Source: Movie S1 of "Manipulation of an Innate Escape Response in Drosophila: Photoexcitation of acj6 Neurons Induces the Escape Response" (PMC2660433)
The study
The authors make flies that produce the blue-light-gated cation channel Channelrhodopsin-2 fused to YFP (ChR2-YFP) in chosen cells through GAL4/UAS, and use light to test what those cells do in larval and adult behaviour.

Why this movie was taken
It is part of the first test of the tool in living animals. Freely moving third-instar larvae carry UAS-chr2::yfp driven in muscles by twist-GAL4 and 24B-GAL4. ChR2 uses all-trans retinal (ATR) as its light-absorbing cofactor, supplied in the food. The text cites this movie for larvae raised with ATR and for larvae without it; the two supplied frames carry no labels, so which animals appear when is unsure. Imaging and illumination were on a Leica MZFLIII fluorescence stereomicroscope; the methods give 1-2 s periods of blue light at about 0.2 mW/mm². YFP marks the fusion protein, but whether the yellow seen here is YFP signal is not stated. No clock or scale bar is visible, and the frame interval is not given.

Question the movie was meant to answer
Does blue light change the movement of larvae with ChR2 in their muscles, and does feeding ATR make a difference?

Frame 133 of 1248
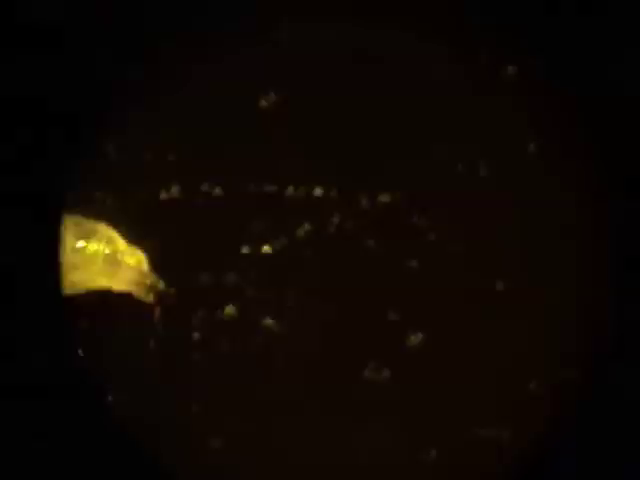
A crawling third-instar larva is a soft, fluid-filled tube driven by segmentally repeated body-wall muscles. Normally, motor neurons release glutamate onto each muscle, depolarising it so that calcium enters and the myofibrils shorten. The nerve cord staggers this by segment, and a forward crawl is a contraction wave running from tail to head while the other segments relax and re-extend. Here twist-GAL4 and 24B-GAL4 place ChR2-YFP in the muscles themselves, so blue light should bypass the nervous system: the channel passes cations, the fibres depolarise, and many segments could contract together instead of in sequence.

The movie opens with a title card: twi-GAL4, 24B-GAL4; 2xUAS-ChR2 "Without Supplementary Retinal". This first larva is therefore the unfed control. Two UAS copies should give its muscles plenty of channel protein, but flies lack endogenous all-trans retinal [PMC3247229], so little of that protein should capture light. Any response here would have to come from light alone or from traces of cofactor.

Only part of the larva is in the field, its body narrowing to a tip with small dark structures, probably the head and mouthparts. The body glows against a dark background, so excitation light is probably on; ChR2-YFP may contribute, but cuticle and gut autofluoresce too, and the brightest internal patches cannot be assigned to muscle. One view of its tapered outline cannot separate relaxation from a normal crawling phase.

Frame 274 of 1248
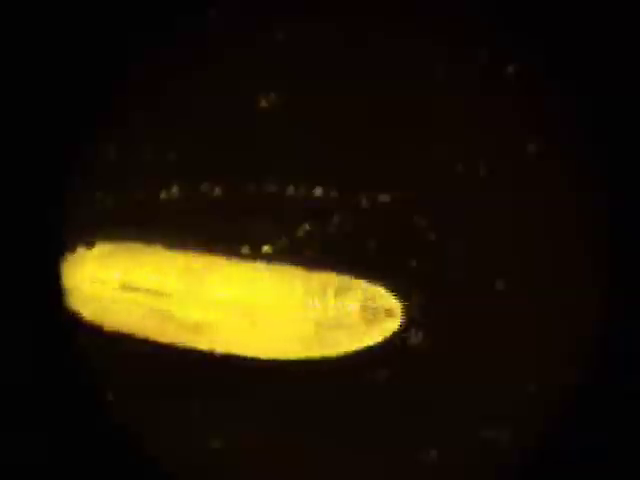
The larva is crawling head first, so its segmental muscles are still contracting and relaxing in an ordered sequence. The narrow end leads the advance into the field, supporting its identification as the head. This end alternates between a drawn-out, slender tip and a blunt one, then stretches out again as the body gains ground. In ordinary crawling, circumferential narrowing and fluid pressure extend the head, the mouth hooks grip, and longitudinal muscles shorten the front segments.

Almost the whole body is now visible, with its front end blunt. Because a similar blunt phase was followed by re-extension and further progress, this one is probably part of the stride, not yet evidence of light-driven contraction.

The larva glows throughout without stopping. If this light can activate ChR2, that fits an animal lacking ATR, but an ineffective wavelength or intensity would look the same. The stronger glow need not mean more ChR2-YFP; illumination and camera saturation could explain it.

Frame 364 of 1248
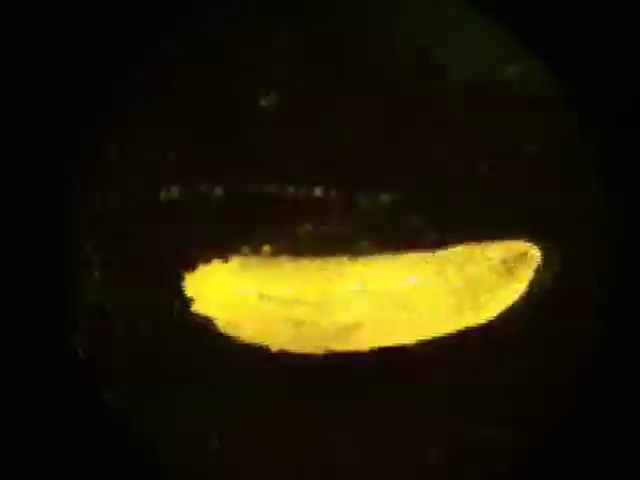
The larva sweeps its head to one side, then the other, and crawls off along the second heading, so its muscles are still under patterned nervous control. Bending the front probably means longitudinal muscles in the thoracic segments shorten more on one side while the other side lengthens. The front then stretches thin, and the tail is pulled forward as the body follows.

Partway through, the background brightens and later darkens again, probably marking a pulse of blue light; the steady glow before it was then not the test stimulus. During the brighter phase the head re-extends, the tail completes a forward step, and the body never locks into a shortened state. The next step begins about one stride later. If this was the blue pulse, the ChR2 muscles were not strongly depolarised together, as expected for an animal raised without added ATR.

The first head bend preceded the brightening, so that sweep was not triggered by it. The reversal starts soon after the light and may be ordinary exploration or natural light avoidance, which does not need ChR2.

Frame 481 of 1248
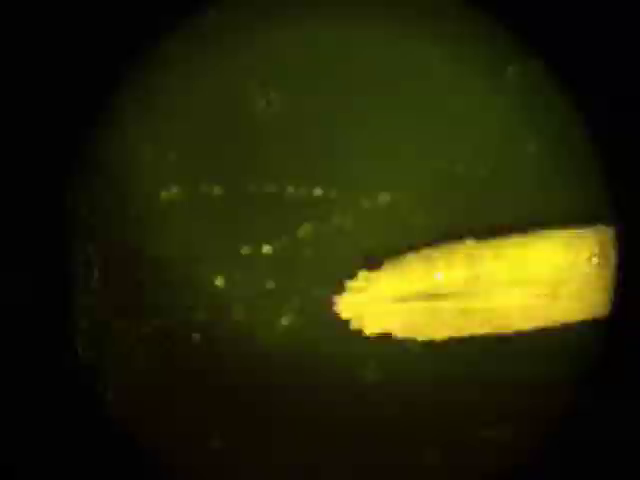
The larva keeps crawling through what is probably a second blue pulse, so its nerve cord still seems to be pacing the muscles segment by segment. Before the background brightens, the head stretches thin, then blunts as the tail is drawn forward. The front is already re-extending as the light comes on, and it finishes stretching as it reaches the edge of the field. The tail then pauses as it does between strides in the dark, and takes a whole step forward, about a sixth of body length, while the field is lit. Tail steps begin about 42-45 frames apart, dark or lit, as expected when an undisturbed rhythm starts each stride with a contraction of the rear segments. The visible trunk does not swell or lock.

Strong ChR2 current in all the muscles should have blocked that step. Its absence in two apparent pulses strengthens the case for too little functional ChR2, as expected without ATR, although weak or ineffective light remains possible. The head leaves the field near the start of the pulse, so later shortening or turning at the front cannot be judged. Before then, the larva neither stops nor changes heading, giving no clear sign of light avoidance this time.

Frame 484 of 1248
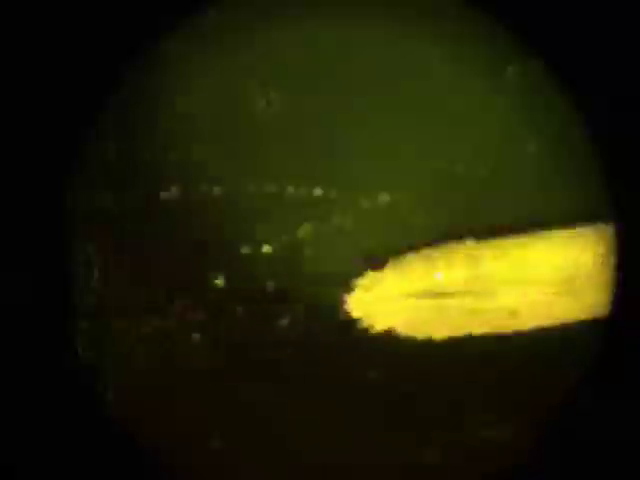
The larva's hindmost segments are shortening, drawing the tail a small step toward the head, while the trunk just ahead hardly shifts. This is how a forward stride normally starts: motor neurons excite the rear longitudinal muscles first, then the contraction passes forward and the segments behind it re-extend. Only the start of that sequence fits within these few frames; the wave is not seen travelling, and the head is still out of view.

The rear shortening alone cannot exclude ChR2-driven contraction, but the visible trunk does not shorten or bulge with it, so body-wide activation remains unlikely. The background darkens behind and beside the larva, but patchily, as video compression could produce, so it does not securely mark the end of the apparent blue pulse. The tail step therefore cannot be read as release from light, and the case for little functional ChR2 is essentially unchanged.

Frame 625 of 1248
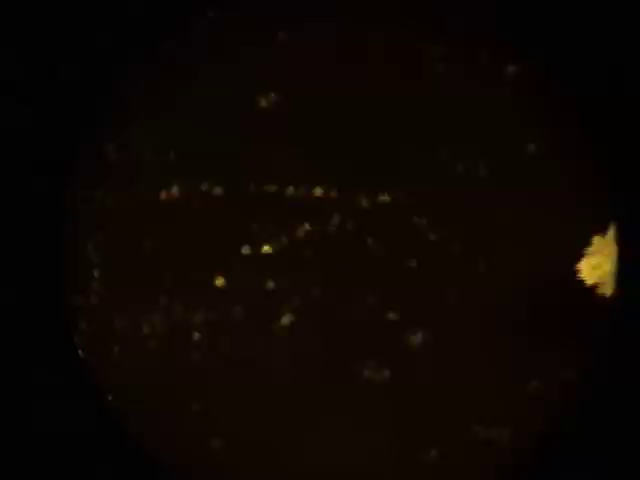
The larva crawls out of view with no change of pace or heading that I can see in its rear segments, so its nerve cord is probably still driving ordinary forward strides. The tail advances by similar amounts throughout, its end alternating between blunt and drawn-out, and its steps begin about every 45 frames, as they did under the apparent pulses. That fits rear longitudinal muscles shortening as each wave starts, then being stretched again as the wave moves forward, although the wave itself lies mostly out of view.

The background is now evenly dark, so the patchy dimming in my last note was probably the pulse ending after all. Muscles held contracted by ChR2 should relax once the channels close, and the body should lengthen or restart. The tail shows no such release and simply keeps stepping. This modestly strengthens the case for little functional ChR2, as expected for a larva raised without added ATR, but the light may have been too weak, and the front half was unseen.

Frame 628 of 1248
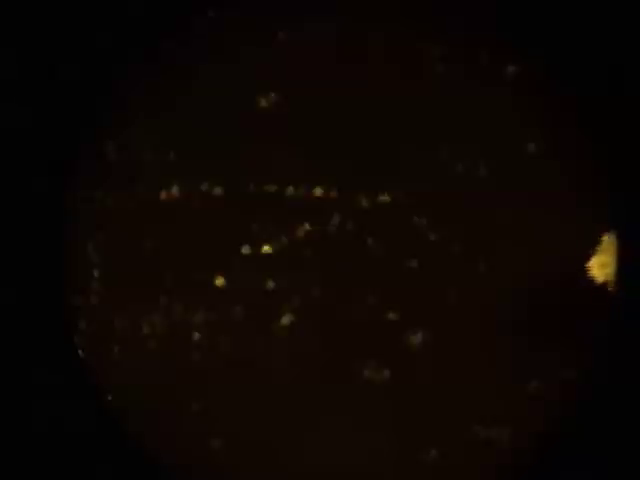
The larva's hindmost segments move another small step toward the head, so its forward crawl continues in the dark after the apparent pulse. The tail tip advances over these three frames without pausing or slipping back. That fits rear longitudinal muscles shortening at the start of a stride, but with only the tip in view, I cannot separate local shortening from the whole rear being carried forward. The visible part gets smaller and narrower because a tapered tail is leaving the field, not because circumferential muscles are seen contracting.

The background stays evenly dark, so this step does not test ChR2 again. In other preparations the channel closes within tens of milliseconds of light-off, and muscles with or without retinal should then follow their motor neurons. The case for little functional ChR2 in this animal, as expected without ATR, still rests on its crawling through the two apparent pulses.

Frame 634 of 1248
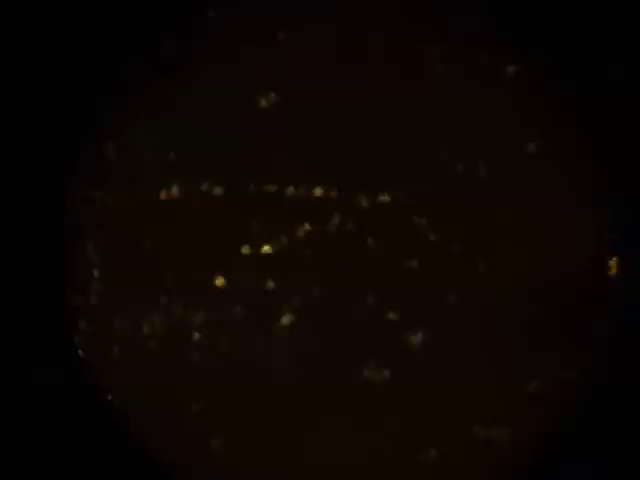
The larva draws almost the last of its tail out of view, so its muscles are still producing forward movement after the apparent blue pulse. The tail tip advances steadily toward the head, by similar amounts to the final frame, and never slips back. That fits rear longitudinal muscles in the shortening that opens a stride, as proposed before, but passive towing by segments farther forward would look the same with so little tail visible. The shrinking, fainter sliver is the tail crossing the edge of the lit field and says nothing about ChR2-YFP level or muscle state.

The background remains dark, so ChR2 is not being tested here. With the animal practically gone, what it can tell us is nearly complete: it crawled through two apparent pulses without visibly locking. Too little retinal, as its title card says of its diet, is the probable reason, but weak light remains possible. An animal that contracts under the same illumination would help separate the two.

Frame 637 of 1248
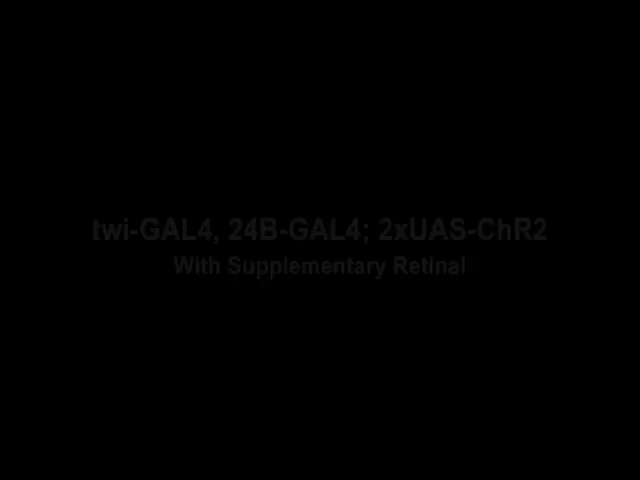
No larva is in view. The movie changes to a title card naming the next animal as twi-GAL4, 24B-GAL4; 2xUAS-ChR2 "With Supplementary Retinal". The opening card gave the first larva the same genotype but "Without Supplementary Retinal", so the larva that crawled through two apparent pulses was the unfed control, and the labelled difference between the clips is the cofactor.

The "2x" means two UAS-ChR2 copies, which should raise the amount of channel protein in the muscles of both animals. Protein alone is not enough: fly visual pigments use 3-hydroxyretinal [PMC9405971], and all-trans retinal is not endogenously present in Drosophila [PMC3247229], so fed ATR should turn dark channels into light-gated ones.

If so, blue light should now depolarise muscle fibres directly and shorten many segments together, with re-extension once the light goes off. If this larva also crawls on unchanged, weak light becomes the likelier explanation for both animals.

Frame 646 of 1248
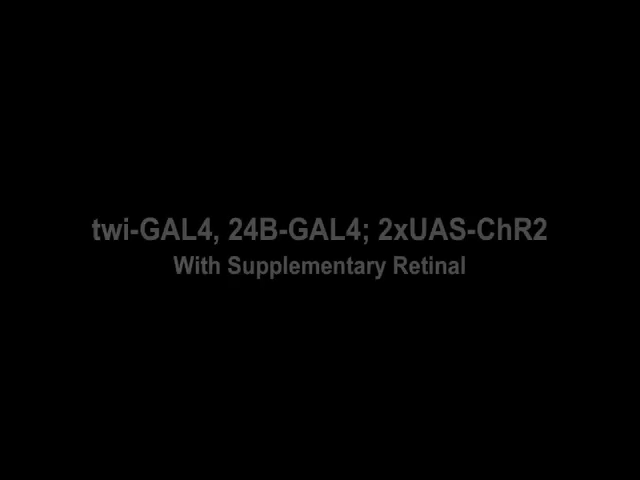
No larva is in view, so neither muscle nor ChR2 is being tested; the same title card simply becomes easier to read. It confirms the genotype and "With Supplementary Retinal" but says nothing about the light.

The useful comparison comes next. The two cards give both larvae the same drivers and transgene copies, so a difference under the same blue light would point to the cofactor rather than to channel expression or light alone. The telling sign would be shortening of many segments that begins with the light and ends soon after it, since an ordinary stride or head retraction can also blunt the body for a moment.

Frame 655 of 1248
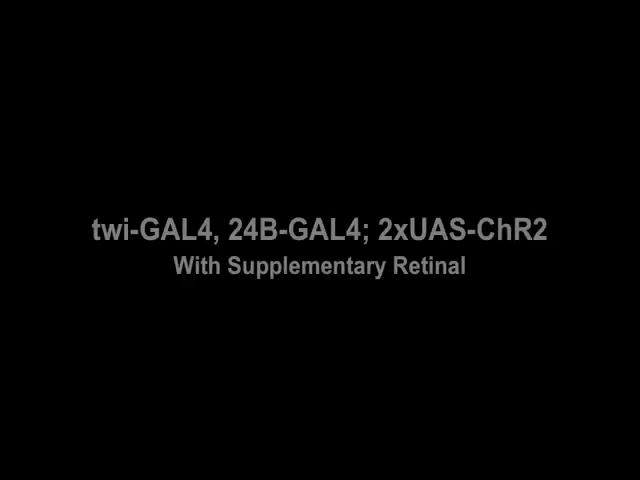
No larva is in view, and the retinal title card only fades in further, so this interval tests neither muscle nor ChR2. The first larva remains the unfed control named on its own card.

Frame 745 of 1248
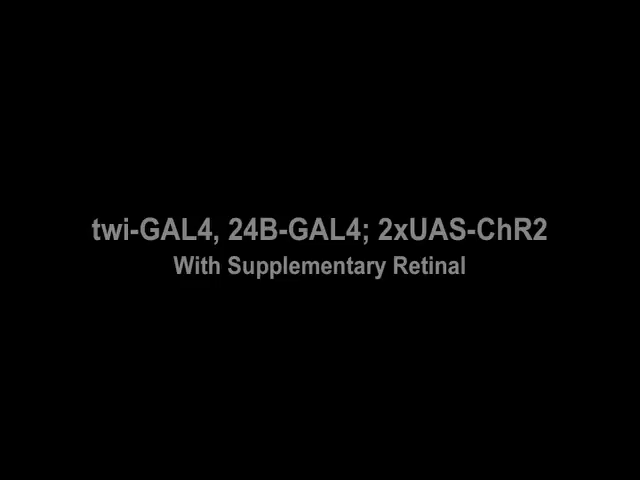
No larva is in view: the retinal title card reaches full brightness and then fades, so neither muscle nor ChR2 is tested here. The fade suggests that the retinal-fed animal's clip is about to begin, but its response is still unseen.

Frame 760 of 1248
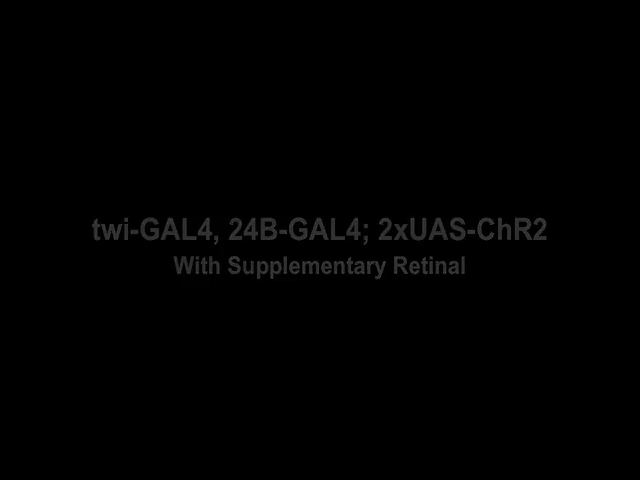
No larva is in view yet: the retinal title card has almost faded out, so neither muscle nor ChR2 is tested in this interval. The retinal-fed animal's response is still to come, to be set against the labelled unfed control that crawled without interruption.

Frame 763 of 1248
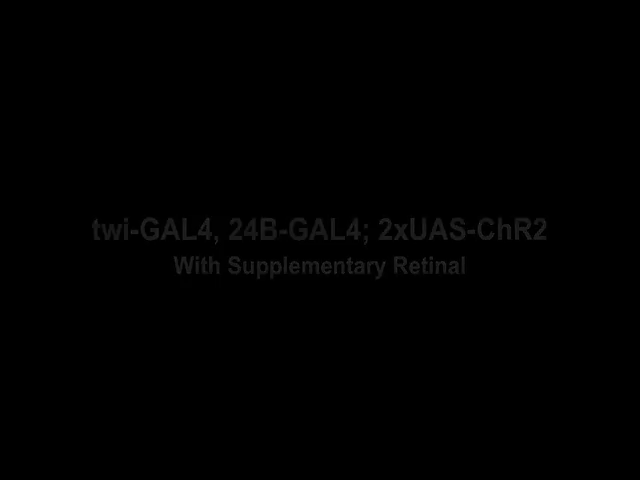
No larva is in view, and the retinal title card only dims further, so this interval tests neither muscle nor ChR2. Whether ATR-loaded channels make the next animal's body-wall muscles shorten together under blue light is still unseen.

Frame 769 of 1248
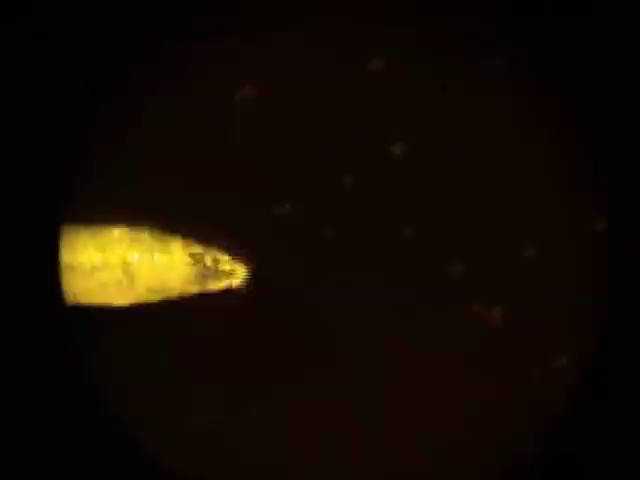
The retinal-fed larva, going by the card just shown, is now in view with its front segments drawn out, so its muscles do not appear locked in a shared contraction before the test. Its body narrows to a head with dark structures, probably the mouth hooks and their internal skeleton. The head tip alone is broken into fine comb-like lines, which in interlaced video means movement between two half-frames. The head is therefore probably extending or retracting while the trunk is nearly still, as in a normal stride, but one frame cannot give the direction.

The background is dark, as it was between the first larva's apparent pulses, so the blue light is probably off. The steady glow shows that the body is being excited, but apparently without strongly opening ATR-loaded ChR2, perhaps because its wavelength or intensity is unsuitable. This extended posture is the baseline against which light-driven shortening can be judged.

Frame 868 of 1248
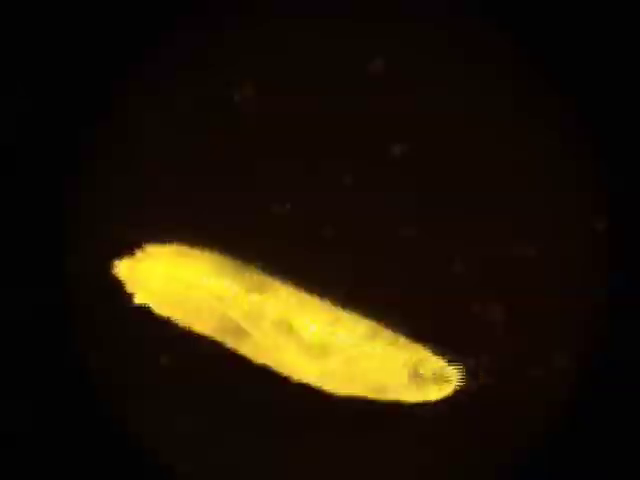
The retinal-fed larva crawls head first with ordinary strides, so its nerve cord is still pacing its muscles before any test light appears. Its front end alternates between drawn-out and blunt at least three times, gaining ground as it re-extends, and the trunk and finally the tail follow into view. The head also bends to one side and the body follows the new heading, probably because thoracic longitudinal muscles shortened more on that side, as in the first animal's sweep.

The background stays dark, so the blue pulse has probably not begun. Carrying ChR2, apparently with its cofactor, has therefore not visibly impaired crawling, and the steady excitation light does not lock the muscles, which supports my guess that it opens few channels.

The larva ends with its front blunt and the head tip still moving. Earlier blunt phases re-extended without a pulse, so this is probably another stride phase, not a ChR2 response. The whole body is now visible for comparison under light.

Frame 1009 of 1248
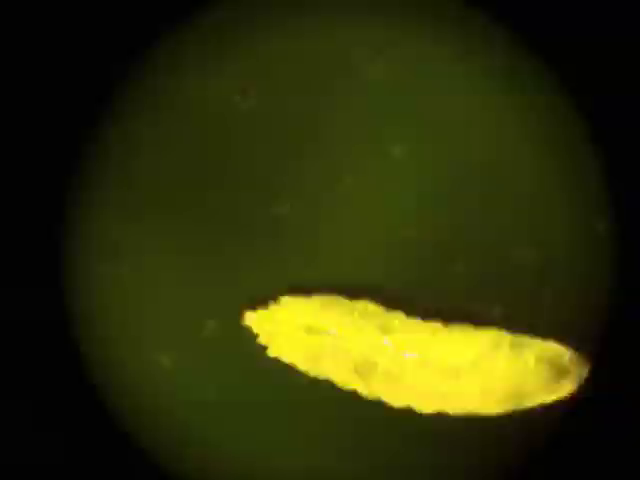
The retinal-fed larva stops crawling and holds a contraction along its length while the blue light is apparently on, as expected if ATR-loaded ChR2 depolarises many body-wall muscles at once. As the field brightens, the tail finishes the step it had begun in the dark and then stops, while the outstretched head draws in within about 15 frames. The body loses about 15% of its stretched length, but ends hardly shorter than the shortest phase of its dark strides. What sets the response apart is that it is held: the tail stays put for longer than a whole stride cycle, with no wave and no head re-extension. The outline becomes scalloped on both flanks together. Longitudinal muscles attach near segment borders, so simultaneous shortening probably buckles the cuticle between them.

Within a few frames of the field darkening, the head stretches thin, and soon the tail is pulled forward: the muscles probably repolarise and follow their motor neurons again. The front smooths first, while the inner flank of the bent rear stays wrinkled for a while in the dark. When the light returns, the tail stops again and the scalloping reappears, though this larva was already partly shortened, so little further shortening shows.

A light-evoked pause through the larva's own photoreceptors occurs in foraging larvae [PMC2711092] and could stop crawling, but would not readily explain a held contraction in so many segments. The labelled unfed larva crawled through similar pulses, so lack of retinal is now the best explanation for it and weak light a poor one.

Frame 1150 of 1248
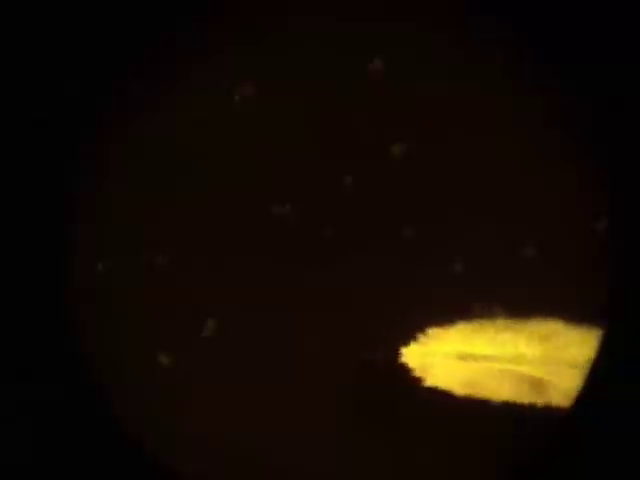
The larva stays contracted until the apparent blue light ends, then returns to crawling, as expected if its muscles lose a sustained ChR2 current and come back under motor-neuron control. While lit, the tail holds its place, the head draws in slightly and bends to one side, and scalloping spreads along both flanks. The bend probably reflects stronger shortening of the longitudinal muscles on the inner side.

After the field darkens, the front smooths and extends first, while the trunk behind still looks scalloped, the same order as after the first pulse. The rear then swings, straightens and advances in uneven steps, about one per 40 frames, as the head leaves view. This second recovery suggests the fibres repolarise and shed calcium without lasting loss of function.

The inner flank of the bent rear stays wrinkled for some time in the dark, as it did after the first pulse, so wrinkling of one flank is not specific to ChR2; bending or ordinary stride shortening can probably produce it. The stronger evidence is scalloping of both flanks at once together with the sustained arrest, and their reversal with the light, seen twice here and in neither pulse of the unfed larva.

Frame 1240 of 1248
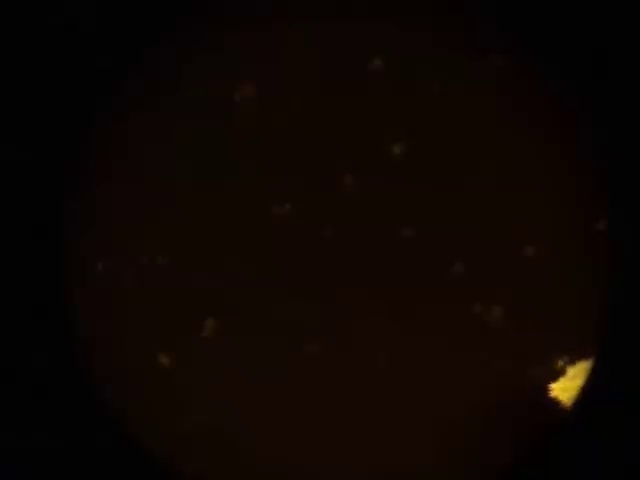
The retinal-fed larva crawls out of view in the dark, so its muscles are again following repeated motor-neuron commands rather than just relaxing after the second apparent pulse. The tail moves toward the head in two larger steps with slower progress between them and never slips back. Its end alternates between blunt and drawn-out, which fits rear longitudinal muscles shortening and then being re-stretched as each wave passes forward, although the wave itself is out of view. The jagged tail edge is partly an interlacing effect and is not evidence of contraction.

No ChR2 is tested here, but the resumed stepping, at about the same interval as before the arrest ended, suggests that the contraction left nerve, synapse and muscle working. Together, the clips support blue light stopping and contracting larvae whose muscle ChR2 has enough retinal, with recovery in the dark. That rests on one larva per condition and two apparent pulses each; both diets are given by the title cards.

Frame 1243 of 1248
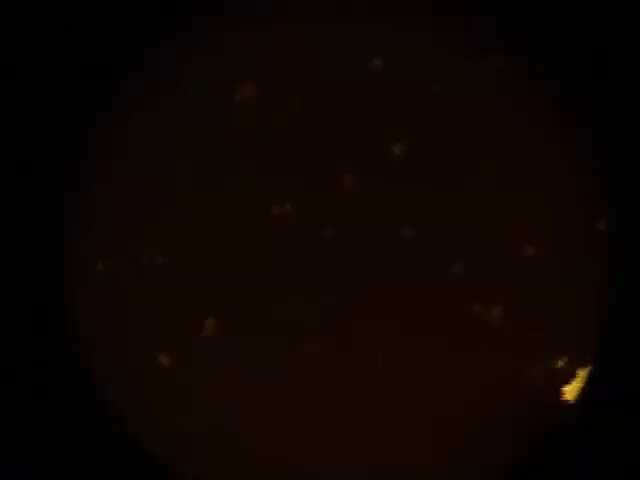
The retinal-fed larva draws its tail another quick step toward the head, so its muscles are still producing forward movement in the dark after the second apparent pulse. The rear edge advances without slipping back, and its comb-like interlaced outline fits tissue in motion, not a held contraction. Specks on the substrate stay put, so the animal itself is moving. Rear longitudinal muscles may be shortening to open a stride, but towing by segments farther forward would look the same with so little tail visible.

The visible sliver shrinks because the tail is leaving the lit field, which says nothing about muscle narrowing or ChR2-YFP level. No light change tests the channel here, so this adds only slightly to the evidence for recovery. The case for retinal-dependent arrest still rests on the two lit periods.

